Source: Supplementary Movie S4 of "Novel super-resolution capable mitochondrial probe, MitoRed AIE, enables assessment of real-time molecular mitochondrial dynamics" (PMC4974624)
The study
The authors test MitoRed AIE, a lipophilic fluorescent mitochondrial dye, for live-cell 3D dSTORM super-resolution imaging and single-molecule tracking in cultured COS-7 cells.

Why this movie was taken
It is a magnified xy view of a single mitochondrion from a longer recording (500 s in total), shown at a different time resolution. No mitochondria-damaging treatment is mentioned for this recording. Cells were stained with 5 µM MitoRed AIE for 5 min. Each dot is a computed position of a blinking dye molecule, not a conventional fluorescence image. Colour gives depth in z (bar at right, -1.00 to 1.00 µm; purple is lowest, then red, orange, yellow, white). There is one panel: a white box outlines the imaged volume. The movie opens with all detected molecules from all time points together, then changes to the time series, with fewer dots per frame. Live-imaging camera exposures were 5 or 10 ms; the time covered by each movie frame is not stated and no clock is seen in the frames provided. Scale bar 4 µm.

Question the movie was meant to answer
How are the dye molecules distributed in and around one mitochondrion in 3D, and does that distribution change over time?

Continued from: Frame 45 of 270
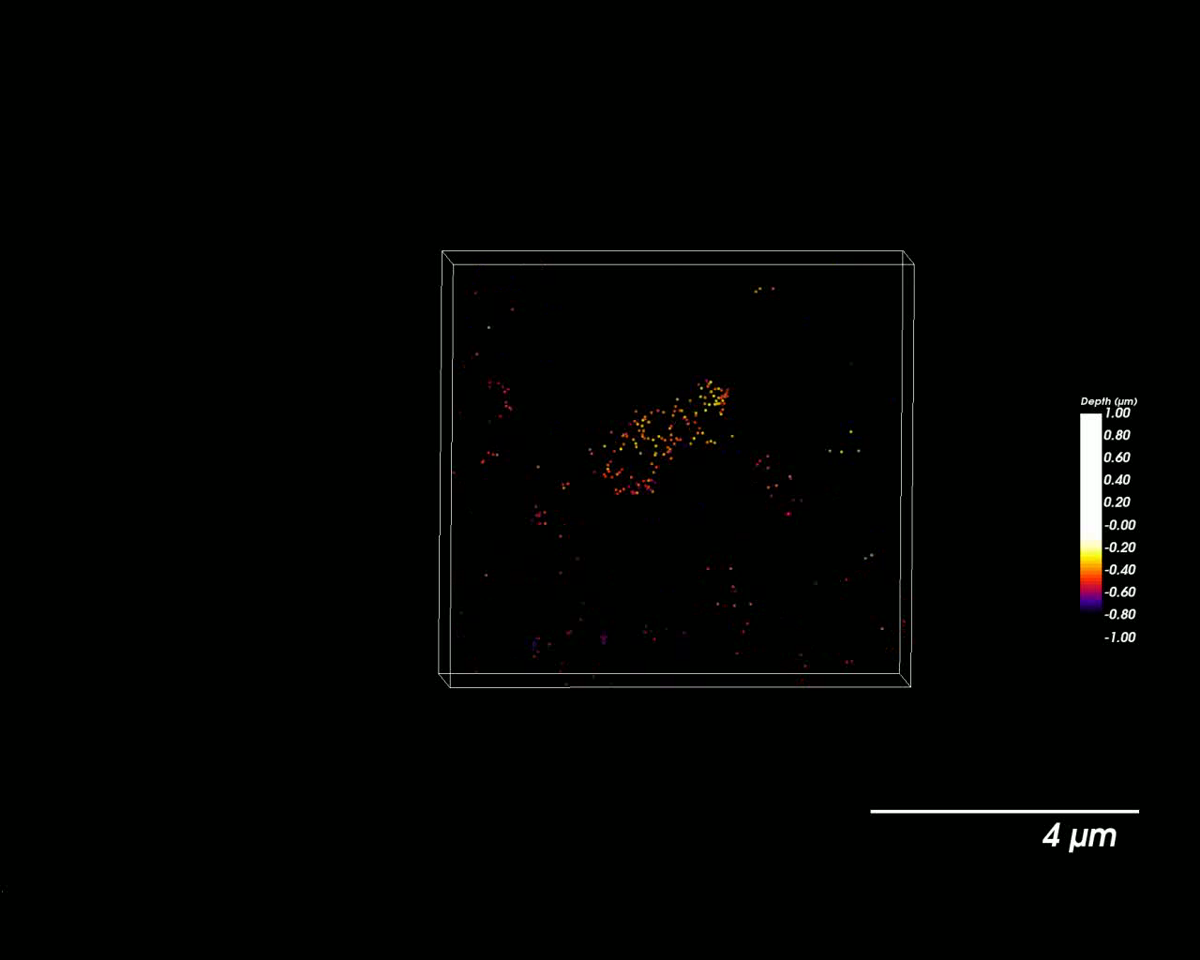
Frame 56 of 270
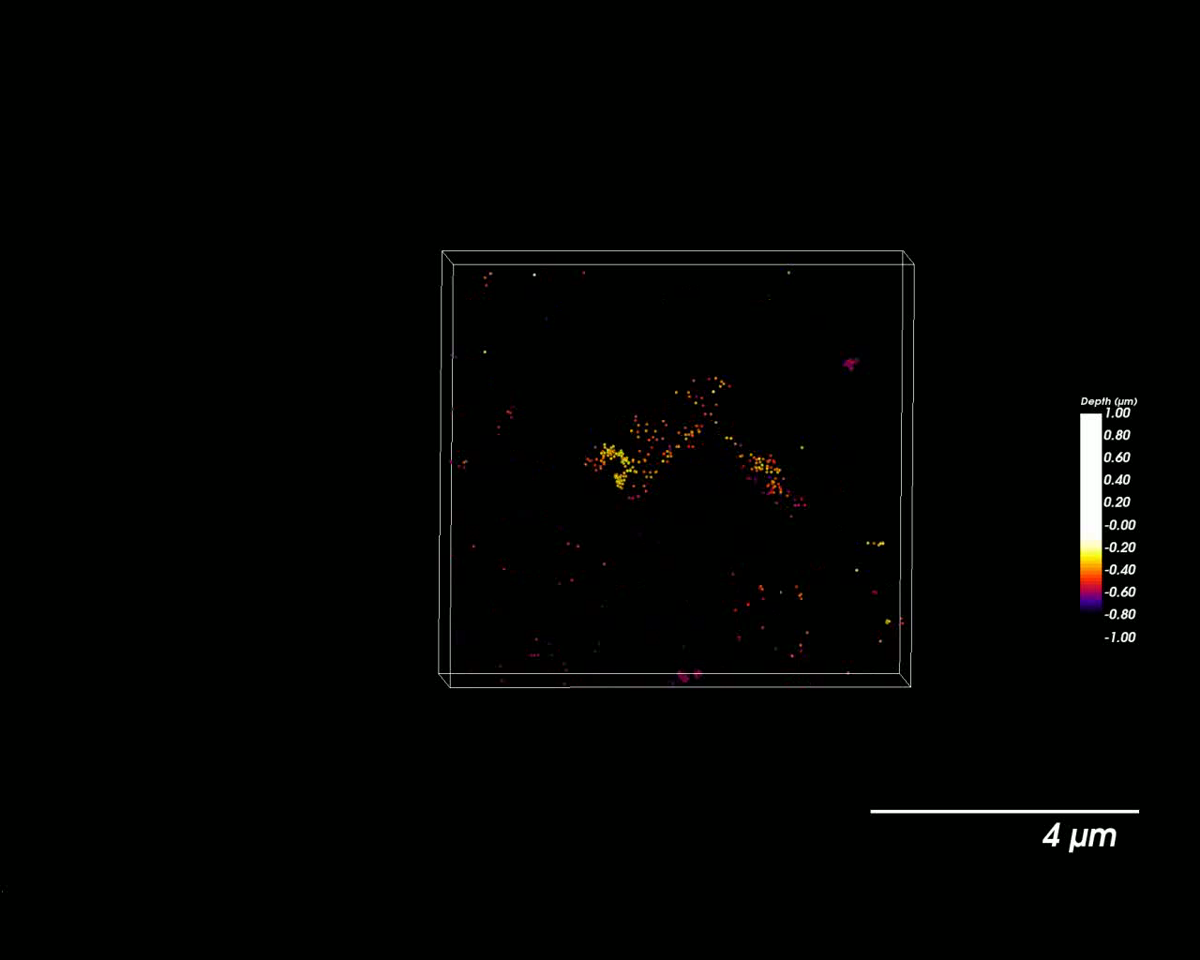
The mitochondrion's arm has regained MitoRed AIE along its old path: after one more sparse spell, a dense cluster about 0.8 µm long formed beyond a thin stretch at the elbow. Lasting detachment or loss of membrane voltage now looks less likely than uneven, intermittent detection.

In the lobe, molecules first gathered low and deep, near -0.5 µm. Then a compact shallow group (about -0.25 µm) appeared on the upper side and, within two snapshots, lay about 0.6 µm away in the outer half as a tight, curved track. Such close spacing and orderly displacement probably reflect one or a few dye molecules detected repeatedly while moving along membrane, rather than the whole lobe curling.

The elbow's hollow gives a clearer case. A shallow clump appeared on the arm side, was replaced by one about 0.4-0.5 µm away on the lobe side, and then by one back on the arm side. Clumps show together only in the snapshots whose windows overlap both positions. One molecule or vesicle hopping back and forth between two resting places explains this simply, though two alternating sources cannot be excluded. This was not a lasting bridge between lobe and arm. A deep patch (about -0.65 µm) farther away stayed in place across several snapshots, suggesting confined or immobile dye.

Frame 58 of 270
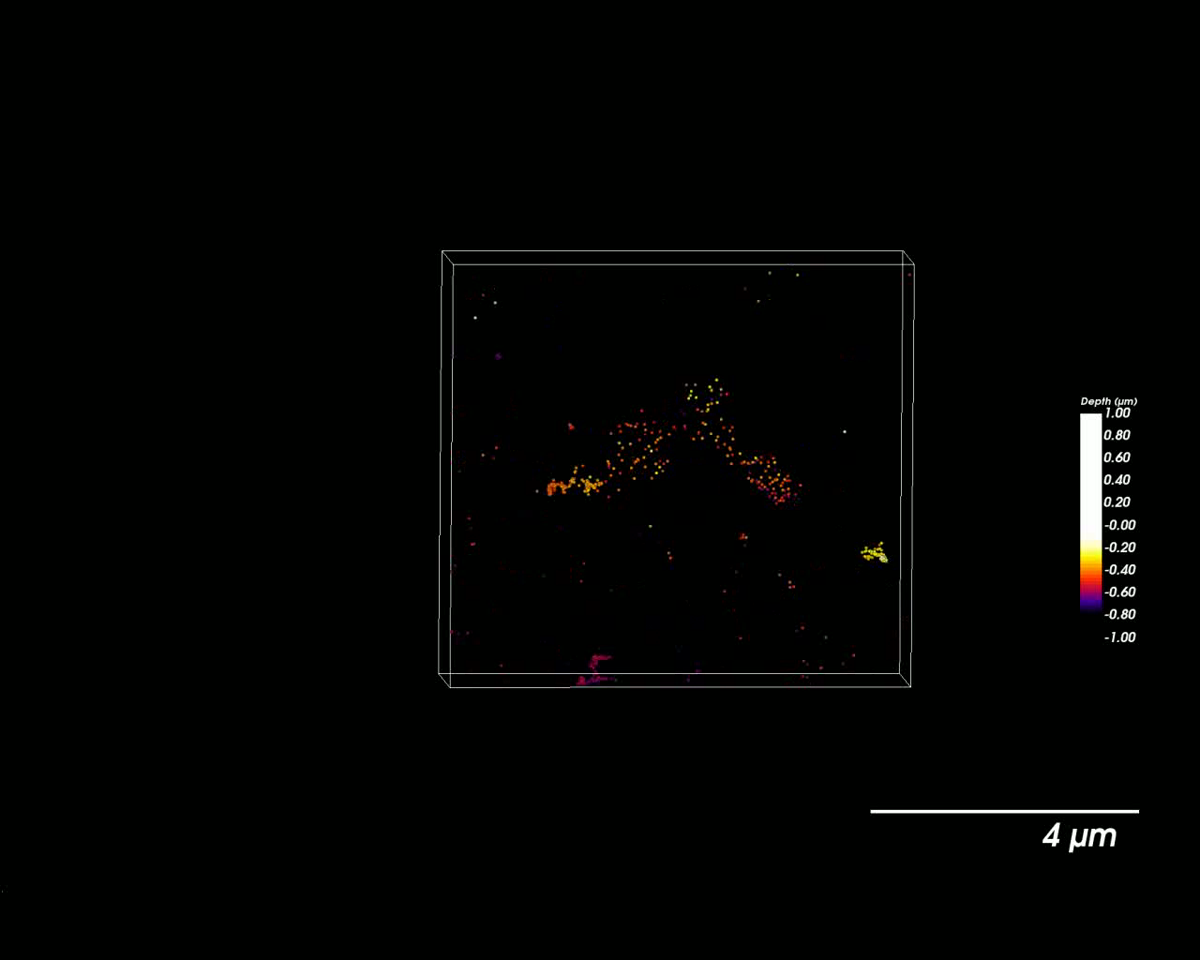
A MitoRed AIE molecule, or a small dye-bearing vesicle, is probably moving out of the mitochondrion's lobe. The tight, shallow track first kept its curve while adding a dense clump at its lower end and a short extension. The curve then disappeared, leaving a string about 0.8 µm long that runs roughly 0.5 µm past the lobe's previous outer end and deepens from about -0.3 to -0.45 µm. This head-to-tail succession supports the earlier idea of one repeatedly detected source, with the clump marking a pause. A thin membrane protrusion labelled by several molecules remains possible.

The mitochondrion itself has probably not followed: the rest of the lobe thinned, then refilled with dispersed molecules, while the elbow and arm kept their course.

Farther away, a shallow patch beyond the arm grew from a short row and persisted, suggesting confined dye. The deep patch noted earlier vanished, and separate deep dye formed a hooked string, again fitting brief local bursts.

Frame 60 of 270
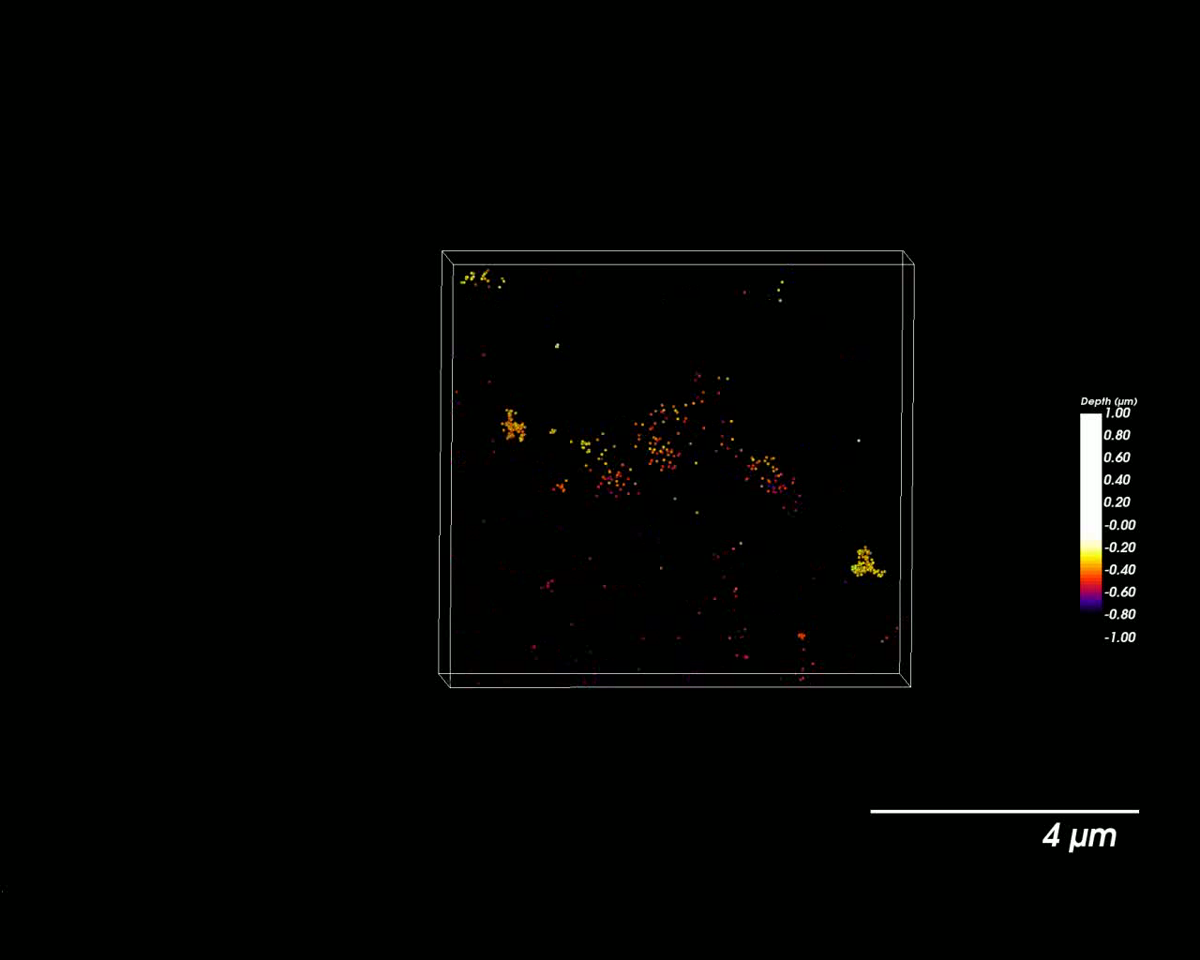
The dye source that seemed to be leaving the mitochondrion's lobe has probably travelled farther. The inner part of its string went dark first, leaving a compact clump at the outer end near -0.45 µm. That clump then shrank to a few molecules as a similar one appeared about 1 µm farther out, near -0.4 µm. The first step fits one source advancing and pausing. The second left no continuous trail, so a fast hop and an unrelated molecule switching on are both possible.

The mitochondrion keeps its course. Its lobe molecules now form two loose groups, with a few shallow ones beyond, while the elbow's tip has thinned. With so few molecules, this probably reflects sampling rather than division.

The shallow patch beyond the arm grew denser and shifted only about 0.2 µm, as expected of confined dye. The deep hooked string condensed, then vanished; another burst flared and shrank, and a shallow one appeared far beyond the lobe.

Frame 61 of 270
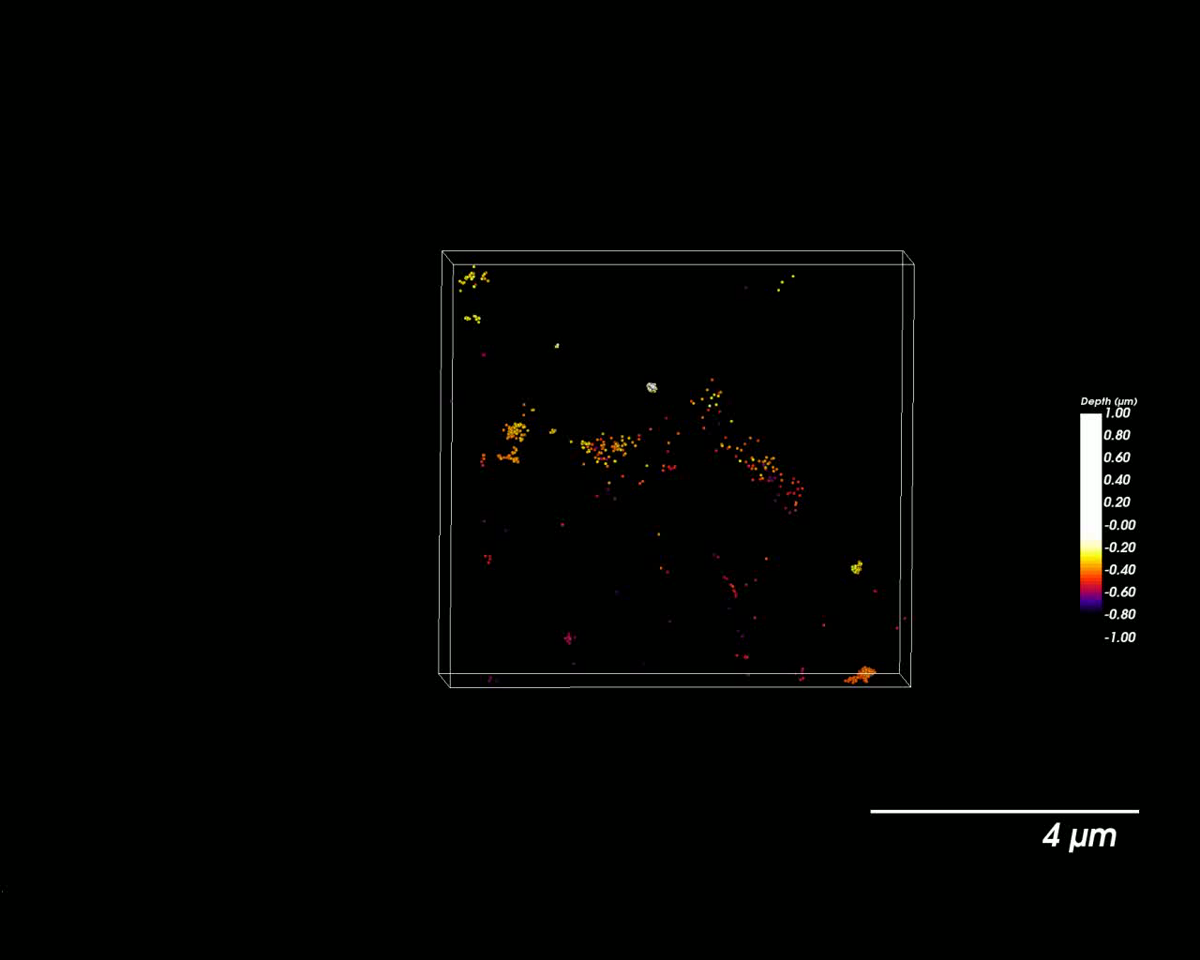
The mitochondrion keeps its bent path while MitoRed AIE is detected from different parts of it. The lobe's two loose groups have given way to one band about 0.8 µm long, mostly near -0.3 to -0.45 µm, and the stretch beside the elbow has thinned. Elbow and arm hold about as many molecules as before, but these now lie at the elbow's tip and farther up the arm, which again deepens toward its far end. Such quick regrouping fits changing samples of one continuous body better than division.

The outer clump beyond the lobe is in the same place, and a smaller one has appeared roughly 0.4 µm away. This snapshot shares about half its detections with the previous one, so the unmoved clump may simply be counted again and does not prove confinement. The new clump could be the same source moving on, or a second one.

The shallow patch beyond the arm shrank to a compact remnant as a dense, deeper cluster (about -0.45 µm) appeared some 1.6 µm away. No trail joins them, so separate sources are more likely than one jumping. A tight, much shallower cluster near the lobe's upper border could be dye on an overlying membrane or vesicle.

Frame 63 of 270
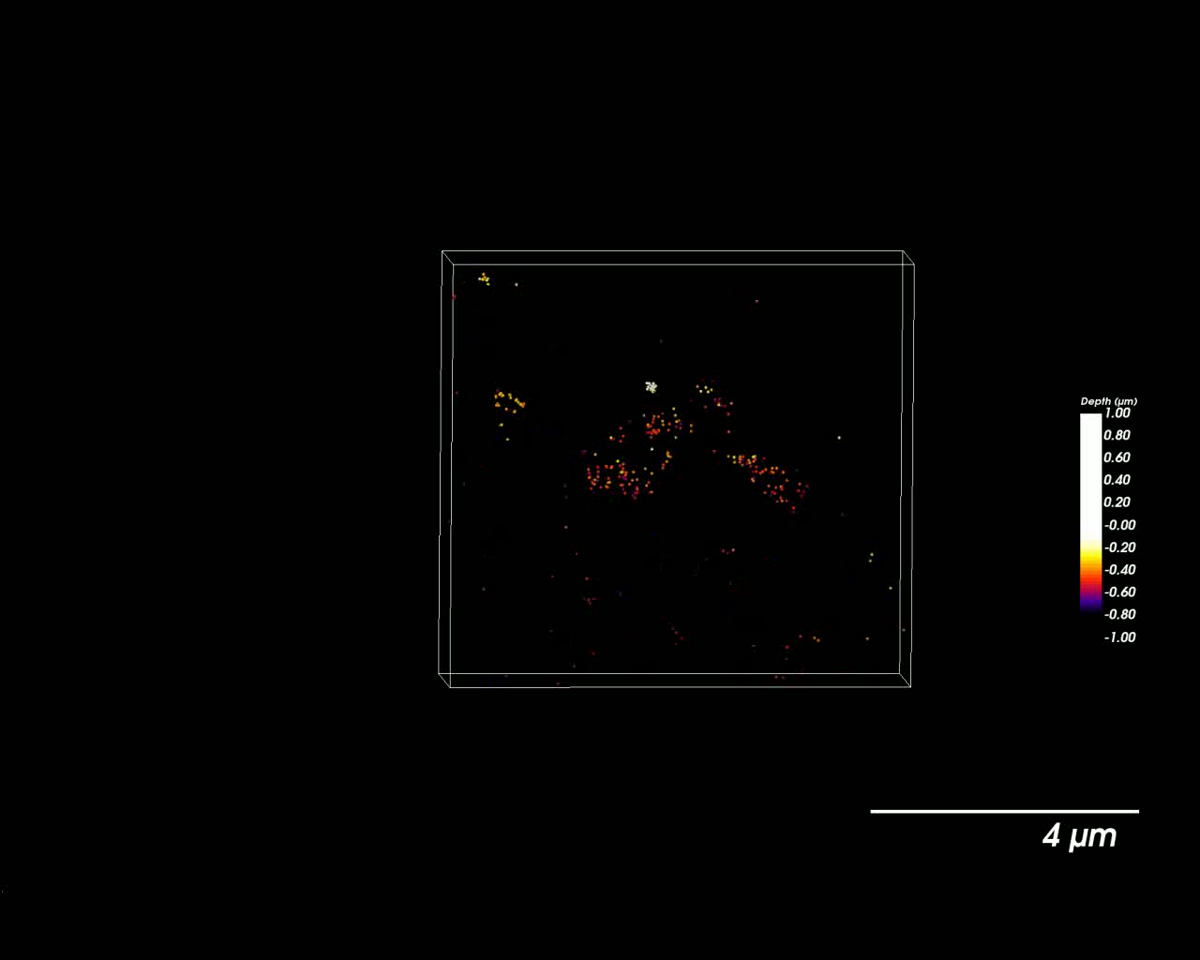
The mitochondrion's arm holds its course while MitoRed AIE detections shift within the lobe. The lobe's upper band gave way to a sparse slanted one, then to a lower band about 1 µm long plus a separate group toward the elbow, mostly near -0.4 to -0.55 µm. A few molecules along the inner side link the two around a sparse middle. This resembles the earlier ring and probably reflects changing samples of one wide or curled body, rather than division.

Beyond the lobe, the two dye clumps became a ladder-like string about 1 µm long, then only its upper end remained. The dye there is not confined to one spot: one source may have moved along a membrane strand, or several molecules may have labelled it in turn.

The tight, shallow cluster above the lobe stayed in place, suggesting immobile or confined dye. The dense cluster far beyond the arm shrank and vanished, as did the shallow remnant nearer it, consistent with separate local bursts.

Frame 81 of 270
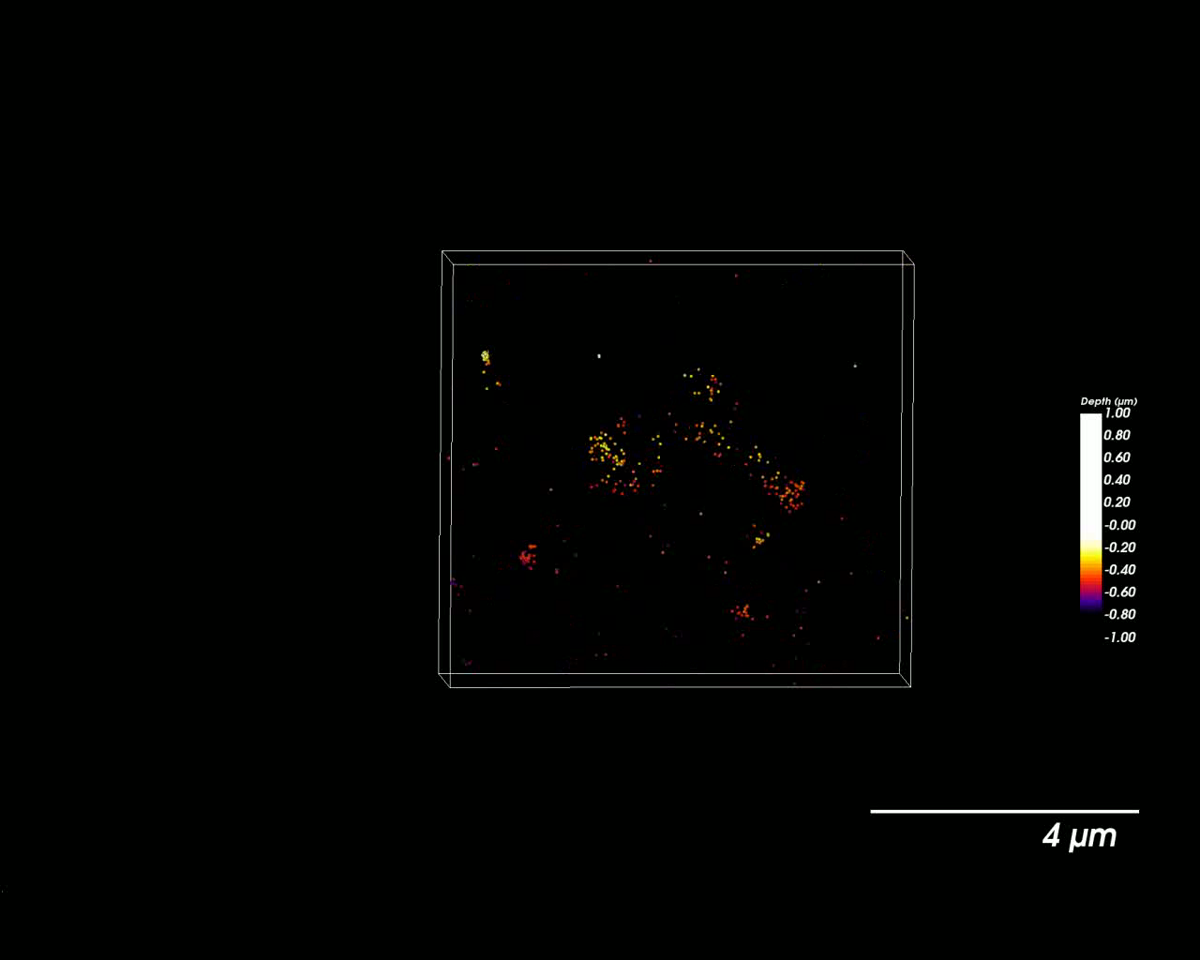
The mitochondrion keeps its bent course, but its outline has grown since the start. Pooling these snapshots, the lobe is about 0.95 µm across, against about 0.75 µm in the opening ten, and the elbow tip reaches about 0.25 µm farther out. The surrounding dye pattern shows no matching shift, so this is local reshaping or wider labelling of the organelle.

Within that outline the detected places keep changing. A dense, shallow cluster about 0.6 µm long (near -0.3 µm) briefly filled the elbow-arm junction, a stretch that had earlier suggested a neck or gap, further supporting a continuous organelle with patchy labelling. The lobe passed from a filled band through open, hooked forms to an outline about 1 µm wide around a sparse middle, its upper outer side near -0.3 µm and its lower margin near -0.5 µm. A compact shallow group formed, faded and re-formed at the lobe's outer end at three separate times. That recurrence suggests a patch of membrane where dye dwells or lights up more often, rather than chance alone.

The shallow cluster above the lobe vanished early. Later a deep patch lay away from the lobe, nearly disappeared, and another appeared about 0.5 µm toward the arm side. With detections almost absent between, separate molecules are as likely as one moving source.

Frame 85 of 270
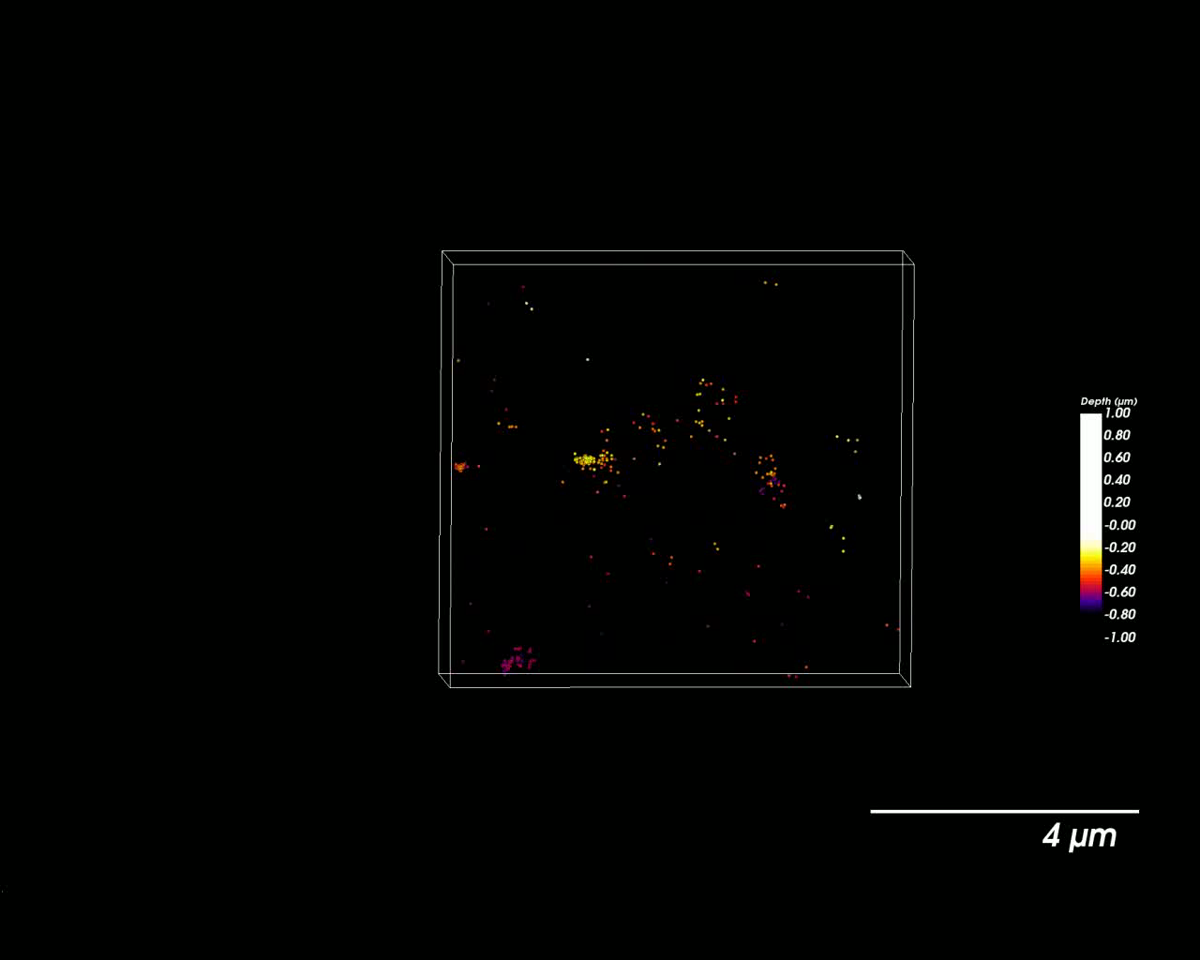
The mitochondrion briefly shows nearly its whole length at once, with MitoRed AIE molecules running from the lobe through the elbow and along the arm, before detection becomes patchy again. That near-continuous trace is further evidence for one connected organelle; the gap that then reopens beside the elbow is probably sampling rather than fission.

In the lobe, the open outline thins, while shallow dye at its outer end persists, shifts only about 0.2 µm and becomes a dense cluster near -0.3 µm. The tight core, about 0.3 µm long, probably reflects one or a few molecules detected repeatedly in a confined stretch of membrane, not the lobe contracting. The arm keeps its path, but detections now span roughly -0.3 to -0.7 µm, perhaps sampling its upper and lower sides or deeper nearby membrane.

Outside, the deep patch on the lobe's far side faded where it was. A shallow burst beyond the arm came and went, and a separate patch near -0.65 µm appeared, consistent with brief local sources.

